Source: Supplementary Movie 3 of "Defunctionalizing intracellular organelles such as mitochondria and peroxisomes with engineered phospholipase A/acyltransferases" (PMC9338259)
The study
The authors build a tool that brings a phospholipid-cutting enzyme, derived from human PLAAT3, to the surface of a chosen organelle in living cells, and test what this does to the organelle. Rapamycin makes two protein tags, FKBP and FRB, bind each other; FRB is anchored on the target organelle and FKBP is fused to the enzyme.

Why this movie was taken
It is part of the detailed characterisation of 18TM, a shortened, catalytically active PLAAT3, targeted to mitochondria. Live COS-7 cells express CFP-FRB-MoA (cyan, left), the anchor on the mitochondrial outer membrane, and mCherry-FKBP-18TM (red, middle), the enzyme, designed to start in the cytosol. Right: merge. Rapamycin (100 nM) is added at about 1 min. Fluorescence microscopy at 37 °C; the printed clock runs from 0.2 to 57.4 min over 86 frames, on average about 40 s apart. Scale bar 10 µm.

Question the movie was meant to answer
Where is the enzyme before and after rapamycin, and does the shape of the mitochondria change over time, and if so how and when?

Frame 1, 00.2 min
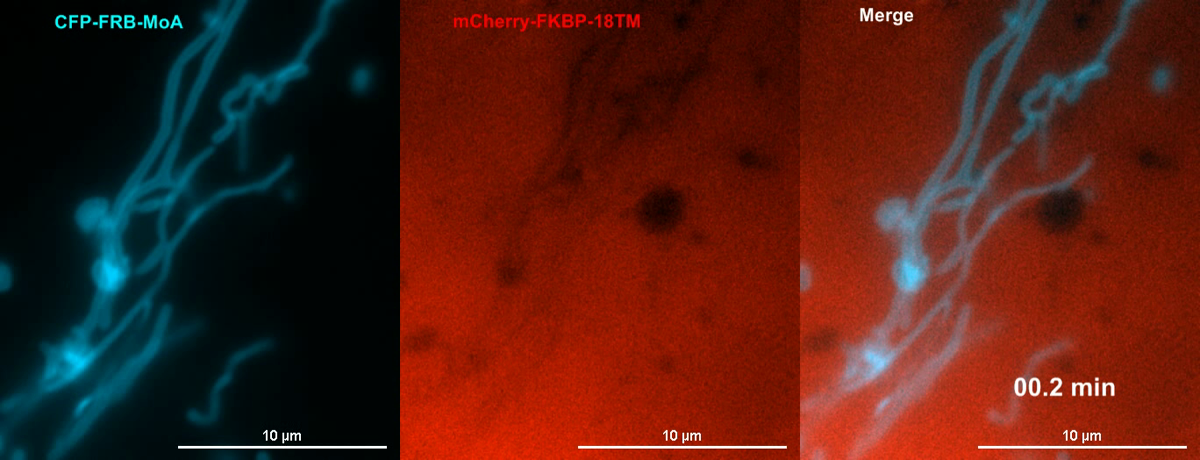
The mitochondria of this COS-7 cell form long, smooth tubules, many bundled side by side, outlined by CFP-FRB-MoA in their outer membrane. In cells generally, such shapes reflect a balance of fusion, fission and pulling along microtubules, and they depend on the lipids of the two mitochondrial membranes. The experiment probes that dependence. PLAAT3 is known to cut an acyl chain from glycerophospholipids, leaving a lysophospholipid and a free fatty acid. Rapamycin should clamp FKBP to FRB and so hold the shortened enzyme against the outer membrane, its potential substrate.

Before the drug, the enzyme is free in the cytosol: mCherry-FKBP-18TM fills the cell diffusely, and the mitochondrial bundle appears as faint shadows where the organelles exclude it. There is therefore no detectable recruitment yet, although a few molecules touching the membrane would be hidden by the cytosolic pool. Larger round bodies that also exclude the enzyme but lack the anchor are probably vesicles or lipid droplets.

The network is mostly tubular but not uniform. One tubule is kinked and coiled, and a few rounded, anchor-rich bodies sit along the bundle. These predate rapamycin, so later rounding must be judged against them; anchor overexpression or ordinary stress could explain them.

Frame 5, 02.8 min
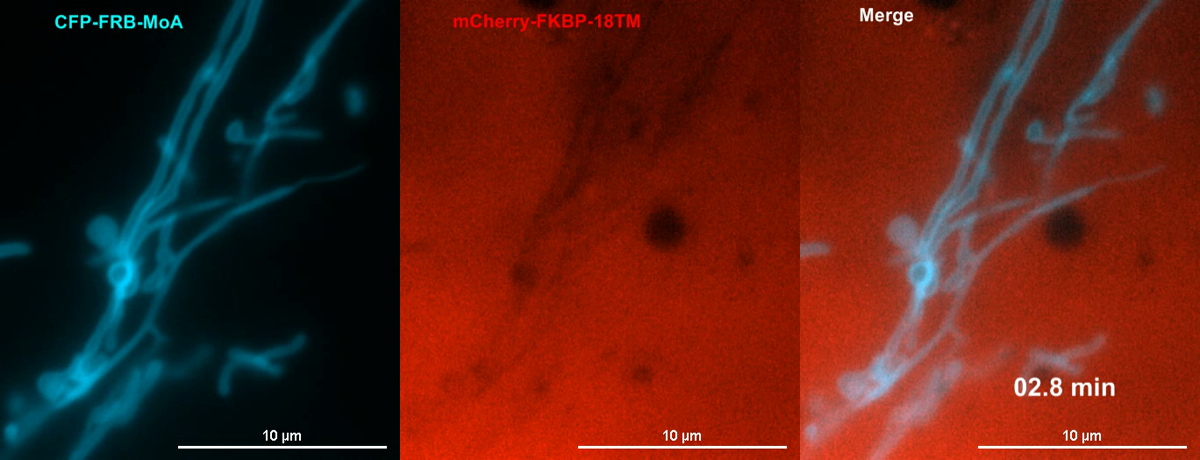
The enzyme is still free in the cytosol almost two minutes after rapamycin: mCherry-FKBP-18TM remains diffuse, and the mitochondria, including the rounded bodies, still show as shadows with no enzyme on their outline. Rapamycin probably still has to mix through the medium, enter the cell and pair enough FKBP with FRB, and early binding could be hidden by the abundant cytosolic pool.

Meanwhile, the mitochondria keep remodelling. The coiled tubule straightens before the drug goes in, and a hook later forms in its neighbourhood. Between 2.2 and 2.8 min the long side branch sends out a thin tip about 3 µm long, probably drawn along a microtubule by a motor, which suggests the membranes remain pliable. One anchor-rich body becomes a clear ring, either a swollen mitochondrion outlined by its outer membrane or a looped tubule. It was already rounded at the start, so this is not evidence of enzyme action; the network remains tubular overall.

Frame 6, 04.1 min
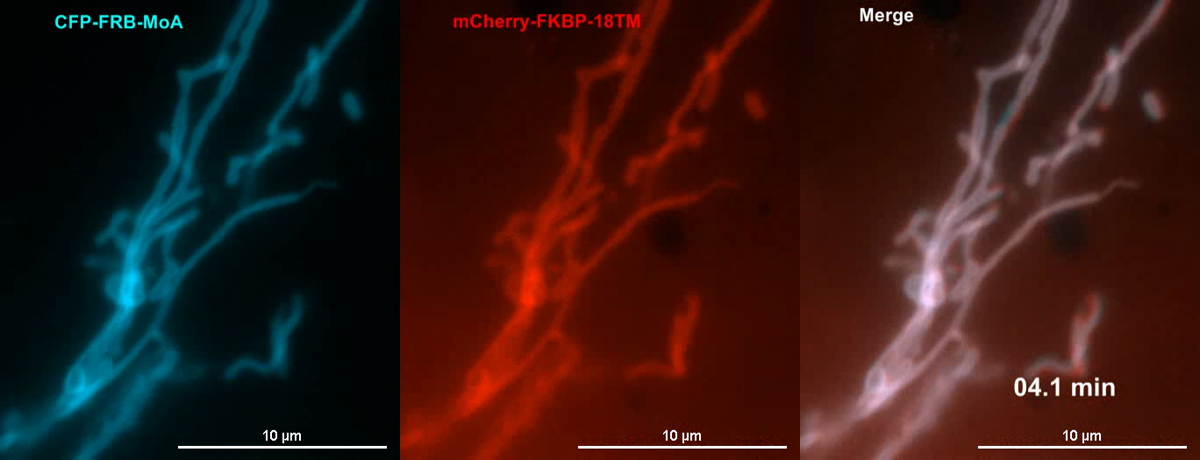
Rapamycin has now clamped the enzyme onto the mitochondria. Within about 1.3 min mCherry-FKBP-18TM goes from avoiding these organelles to tracing every tubule that CFP-FRB-MoA marks, including the isolated fragments, while the cytosol dims sharply. FKBP-FRB pairing therefore seems to have drained much of the free pool onto the outer membrane, about three minutes after the drug. The large round body without anchor remains dark, so recruitment follows FRB rather than membranes in general. Slight offsets between the two signals on mobile fragments probably reflect movement between exposures, not partial binding.

The mitochondria stay tubular despite carrying the enzyme. One tubule bows away from the bundle with a sharp kink, a free fragment bends into an L, and short curled tubules appear where a rounded body sat beside the ring. Such remodelling was already under way before visible recruitment, so it cannot yet be credited to phospholipid cutting. Any enzyme-driven shape change evidently lags binding, perhaps because lipid products must accumulate.

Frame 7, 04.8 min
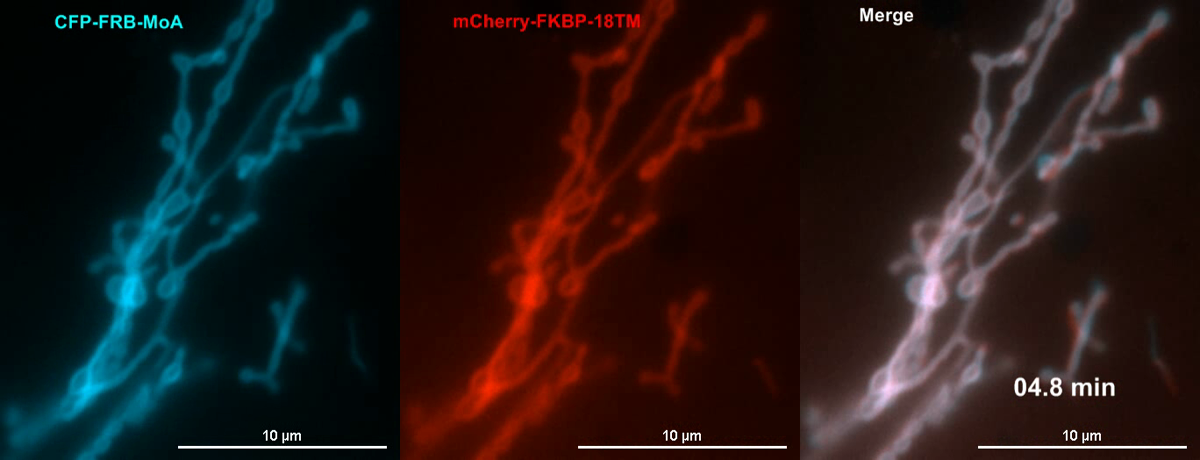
Within about 40 s of visible recruitment, the mitochondria begin to change from smooth tubules into beaded strands. Along several tubules of the bundle, hollow swellings outlined by CFP-FRB-MoA now alternate with narrow necks, and mCherry-FKBP-18TM coats both. The cytosol dims further as more enzyme is captured.

The outer membrane stays continuous through many necks, so this looks like pearling rather than wholesale fission. Lysophospholipids made in the cytosolic leaflet could favour curvature and alter tension, while matrix swelling could widen the beads. Calcium entry can also pearl mitochondria within seconds (PMC13627768), and light damage can bead them (PMC11853634), but the abrupt onset just after binding, absent from earlier frames, favours an effect of recruitment. Tethering alone is an unlikely cause: in a companion movie of this study, lipase-dead full-length PLAAT3 also gathers on COS-7 mitochondria, yet they stay tubular for about an hour.

The long side branch loses its thin tip, shortens and becomes wavy, with a bulb at its base; a small separate body nearby may be a pinched-off piece. The free fragment remains a rod with side branches, as it had been before recruitment, so the response is uneven. A fine strand also arcs from a bead of the bundle toward the neighbouring strand, so the membranes can still be drawn out. Any lag after binding is evidently very short.

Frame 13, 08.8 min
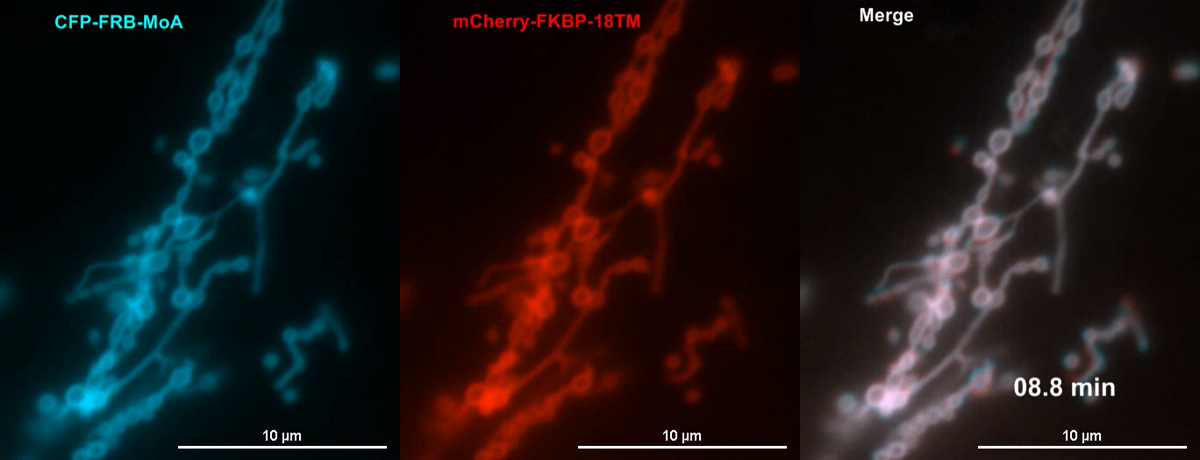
The mitochondria progress from irregular beading to strings of nearly round pearls over about four minutes. CFP-FRB-MoA now outlines many hollow spheres joined by narrow necks, and mCherry-FKBP-18TM coats both while the cytosol darkens further. Continued lipid cutting could explain the progression, with the outer membrane gaining curvature and the beads rounding under tension or matrix swelling. The outlines alone cannot show whether the inner membrane stays continuous.

Complete division still looks limited. One beaded strand loses its reach to the bundle by 5.4 min, and its free end then draws back, consistent with a break or retraction. A few separate round bodies also appear.

The membranes remain mobile and can still be drawn out. A fine tether grows from one bead and meets a neighbouring mitochondrion by 6.8 min, probably pulled by a motor; contact does not prove fusion. Some enzyme-coated tubules stay smooth, and the free fragment becomes zigzagged rather than pearled, so local tension or microtubule attachment may modify the response.

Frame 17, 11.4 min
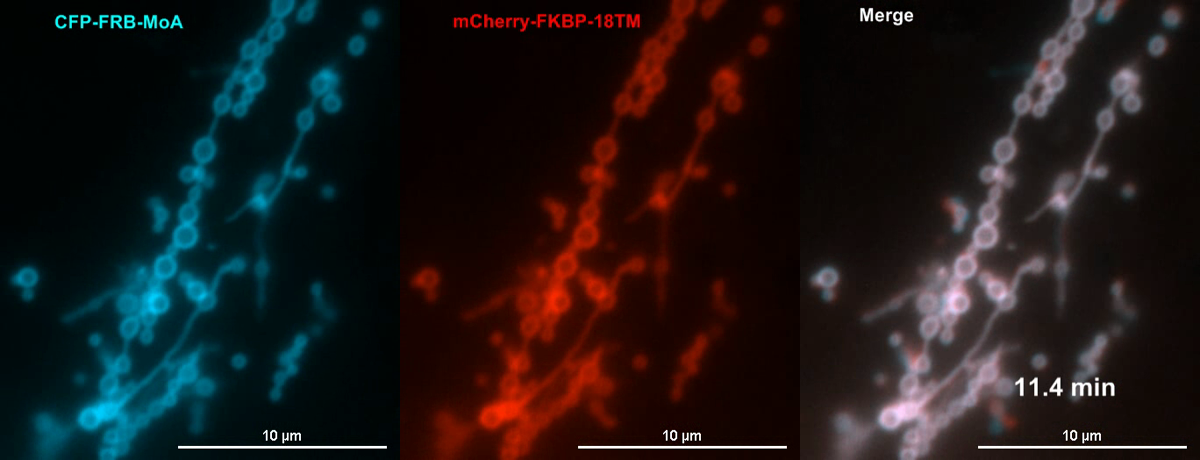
The mitochondria now begin to come apart as well as pearl. Beads along the bundle round into clearer, more evenly spaced spheres, while several thin connections disappear. The bridge between the bundle and the strand running alongside it thins to a single thread by 10.1 min and is broken at 11.4 min, leaving a stub on that strand. In that same final 40 s, a paired bead loses its link to the bundle above. A short beaded offshoot also moves clear of the bundle, though it may only have been lying against it. Rounding is thus gradual but breakage abrupt, as if tension snaps already narrowed necks; Drp1-driven scission is an alternative these markers cannot exclude.

Pearling also reaches mitochondria that had resisted it. The zigzag free fragment straightens, beads by 10.1 min and ends as a short chain with a separate piece nearby; a smooth tubule descending from the neighbouring strand gains a bead. Their earlier resistance was therefore largely delay. One long tubule, though coated with mCherry-FKBP-18TM, still stays smooth, perhaps held taut at both ends.

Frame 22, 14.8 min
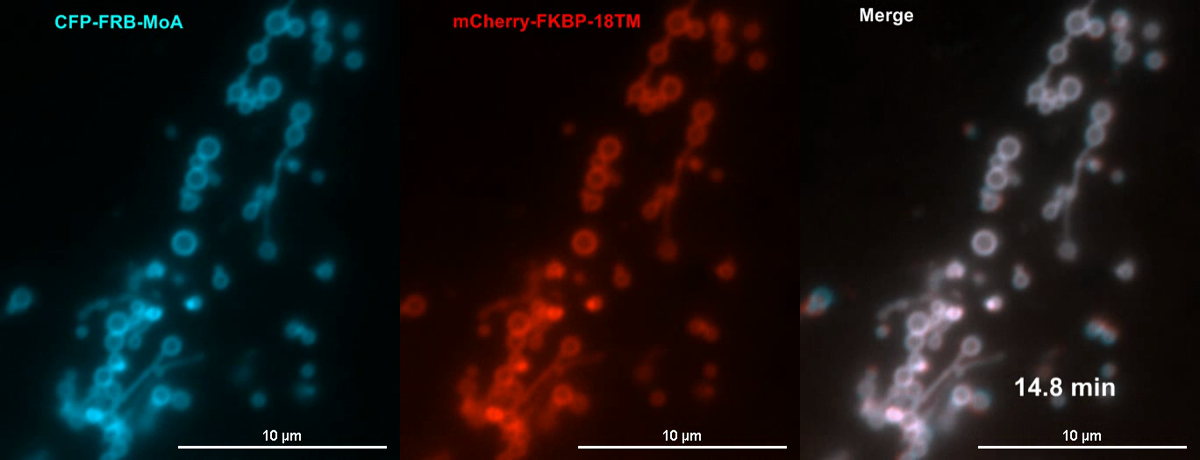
The mitochondria are now fragmenting, as the bead chains that had held together come apart in steps. The main chain breaks below its largest sphere by 12.1 min and above it by 12.8 min, leaving that sphere isolated; farther up, a thin thread still joins the upper and middle groups at 14.1 min and is gone at 14.8 min. The beaded offshoot lies against the chain again by 12.1 min, so its brief parting was probably movement, not a break. The spheres keep closed outlines coated with mCherry-FKBP-18TM, consistent with necks failing and resealing, though whether tension or Drp1 severs them remains open.

The long smooth tubule loses its beaded outer end by 12.1 min, then draws back behind a terminal bulb, as expected of a membrane under tension. It still has not pearled, which weakens my idea that being held at both ends keeps it smooth.

Some spheres now condense. Between 12.8 and 14.8 min two hollow ones become small bodies rich in anchor and enzyme. In one, the membrane first thickens at one pole by 13.4 min, then its footprint falls to less than half while most of its anchor signal remains. This suits an outer membrane that has ruptured and is gathering to one side, better than membrane loss or defocus; the markers do not show what happens to the contents.

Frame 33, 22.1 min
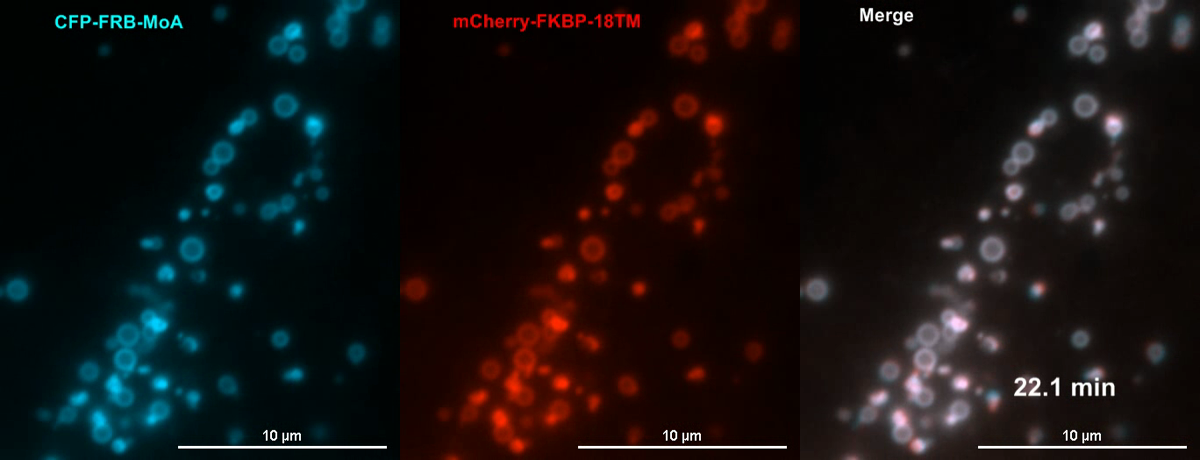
The mitochondria complete their change from network to separate bodies, and more of these now condense. The smooth tubule by the bundle shortens by 16.1 min and is gone by 17.4 min, leaving rounded and short pieces, so its resistance too was only delay. Just a faint, curved tubular remnant persists nearby.

The strand alongside the bundle shows the sequence best. Its thread largely vanishes between 16.8 and 17.4 min, leaving separate spheres below, while two joined beads above appear to merge into one pear-shaped sac, as if their neck opened. The sac rounds by 18.1 min, keeping a thin tail, then by 19.4 min is a compact body rich in anchor and enzyme, and it stays so. Its footprint about halves while its total anchor signal does not fall. A sphere below it condenses within one 40 s step, by 18.8 min.

Other spheres become compact or notched while neighbours remain sharp rings, so focus loss is not the explanation. The outer membrane probably ruptures and retracts into a cap. In a companion movie of this study with the same enzyme, round matrix bodies come to lie beside anchor-rich caps, so the inner compartment may persist here unseen. PLAAT enzymes are known to rupture organelles in the lens (PMC10760033), and inner membrane can push out through a widened outer-membrane opening in apoptosis (PMC6120664). The largest isolated sphere survives.

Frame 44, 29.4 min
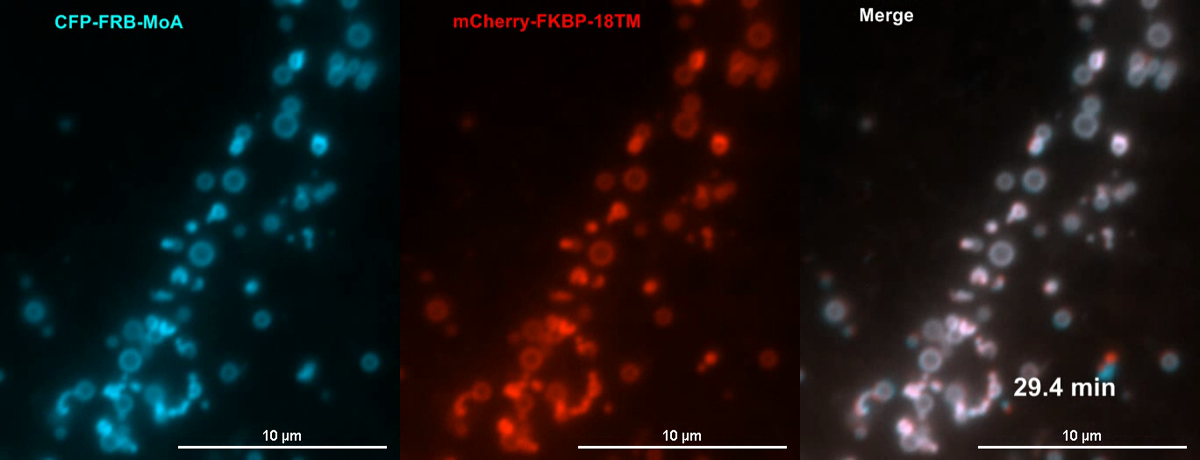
The mitochondria have settled into separate spheres and compact bodies, and change now slows: over seven minutes no network re-forms, and mCherry-FKBP-18TM stays on nearly every body marked by CFP-FRB-MoA. Sustained recruitment probably keeps the membranes from recovering, though this is untested without drug washout.

Collapse continues in only a few. A small ring beside the bundle becomes a compact, tailed body by 23.5 min and stays so. The notched body next to the largest sphere keeps its horseshoe shape throughout, while that sphere stays round, so both are lasting states rather than brief stages, and fragments of one cell differ in fate.

Spheres also meet without merging: an upper one reaches its smaller neighbour by 26.1 min, yet both outlines remain. Lower in the bundle, compact bodies gather into a curved, rod-like chain from 26.1 min; clustering or partial rejoining could explain it, and surface markers cannot decide. Some fragments still move between exposures, so they are not immobilised.

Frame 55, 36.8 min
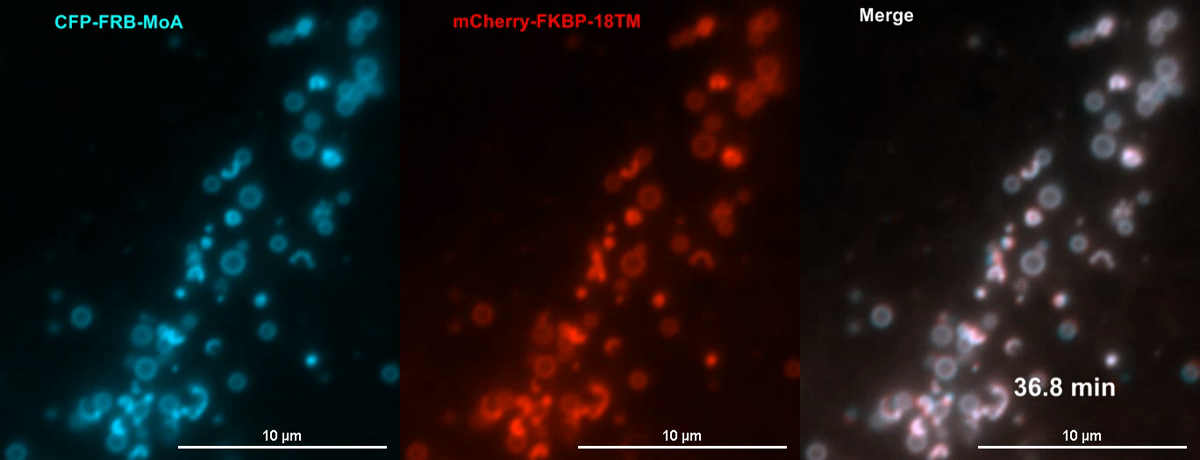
The mitochondria remain fragmented, and change is now mostly the opening out of fragments that had collapsed earlier. Near the remnants of the strand alongside the bundle, a small hooked body opens into a thin arch by 32.1 min and keeps that form. A body beside the lower bundle, often a bright band along one side of a fainter disc, becomes a C by 34.1 min. In the upper chain, a compact body lying against a small ring draws out from about 31 min and is a hook by 36.8 min. All three were hollow spheres before they condensed, so these crescents are probably open sheets or cups of ruptured outer membrane, not short tubules. All still carry mCherry-FKBP-18TM. The teardrop-shaped body in the upper chain loses its tail and rounds by 32.8 min, as membrane tension would favour.

The upper sphere and its smaller neighbour separate again by 32.8 min, so their contact was not fusion. The rod-like chain straightens, parts from the adjoining bodies, then bends into a smooth hook, moving as one piece; this favours linked membranes over loose clustering. The largest sphere stays round, and no network re-forms, so fragmentation looks stable while the enzyme stays bound.

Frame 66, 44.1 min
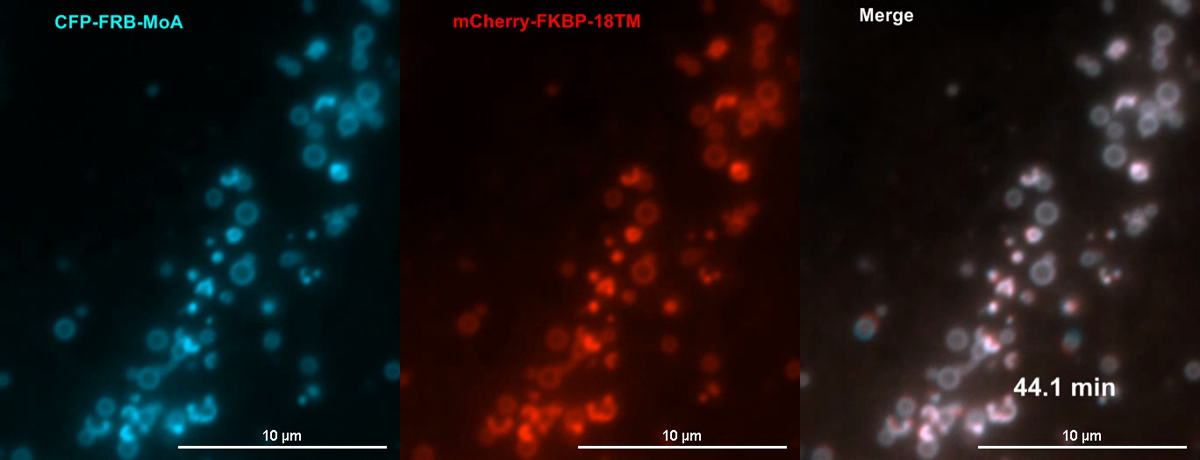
The mitochondria stay fragmented, and single remnants still reshape, though none clearly divides. The thin arch near the neighbouring strand's remnants curls into a C by about 40 min; by 44.1 min it is a tight clump made of the C and a small round body that had already travelled beside it. This curling suits a flexible open remnant of outer membrane, such as a cup turning or closing. Nearby, a round fragment becomes oval by 42.8 min, perhaps slackened or pulled. Farther down, a mobile compact body looks like a short rod and at times like two small pieces. It has alternated between these views since before 23 min, so this is a tumbling or loosely joined pair rather than new division.

The membranes also remain deformable. A sphere in the lower bundle becomes joined to the neighbouring anchor-rich cluster by a widening neck from about 38 min, drawn thin by 44.1 min. A motor-pulled tether is likely; whether the contents are continuous is unknown. The smooth hook compacts into a U, while the largest sphere persists. mCherry-FKBP-18TM still coats these fragments, and no network returns.

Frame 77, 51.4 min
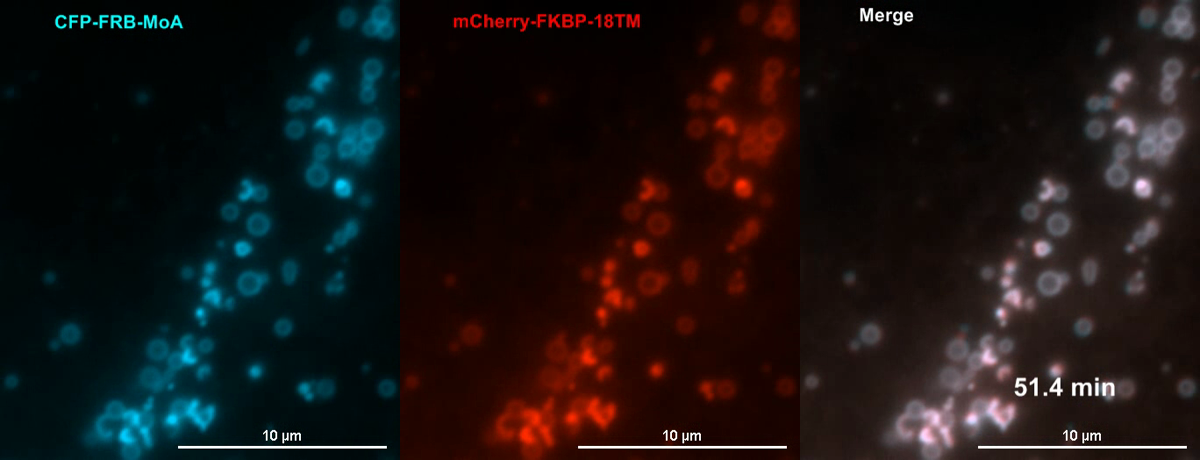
The mitochondria remain a population of separate spheres and compact bodies, with no network regrowth about 47 min after visible recruitment. mCherry-FKBP-18TM still coats nearly every body marked by CFP-FRB-MoA, so the putative cause of fragmentation is still in place. Most large spheres survive, suggesting that whatever collapsed their neighbours is no longer spreading rapidly.

Individual fragments remain flexible. The crescent in the upper chain, once a collapsed sphere, turns its opening sideways by 50.8 min and then kinks into a two-lobed shape, as a cup of loose outer membrane could when it rotates or folds. The horseshoe beside the largest sphere, by contrast, keeps its form. The remnants of the strand alongside the bundle stretch into a thin, knobbly chain by 50.1 min, probably pulled by motors or tension, then appear shorter. The oval body near them stays separate, at times drawn to one side.

In the lower bundle, the thin tether becomes hard to follow, and a small round body lies between the sphere and the cluster. The tether may have beaded or retracted, but crowding hides the step. The small clump left by the arch rearranges without rebuilding a tubule.

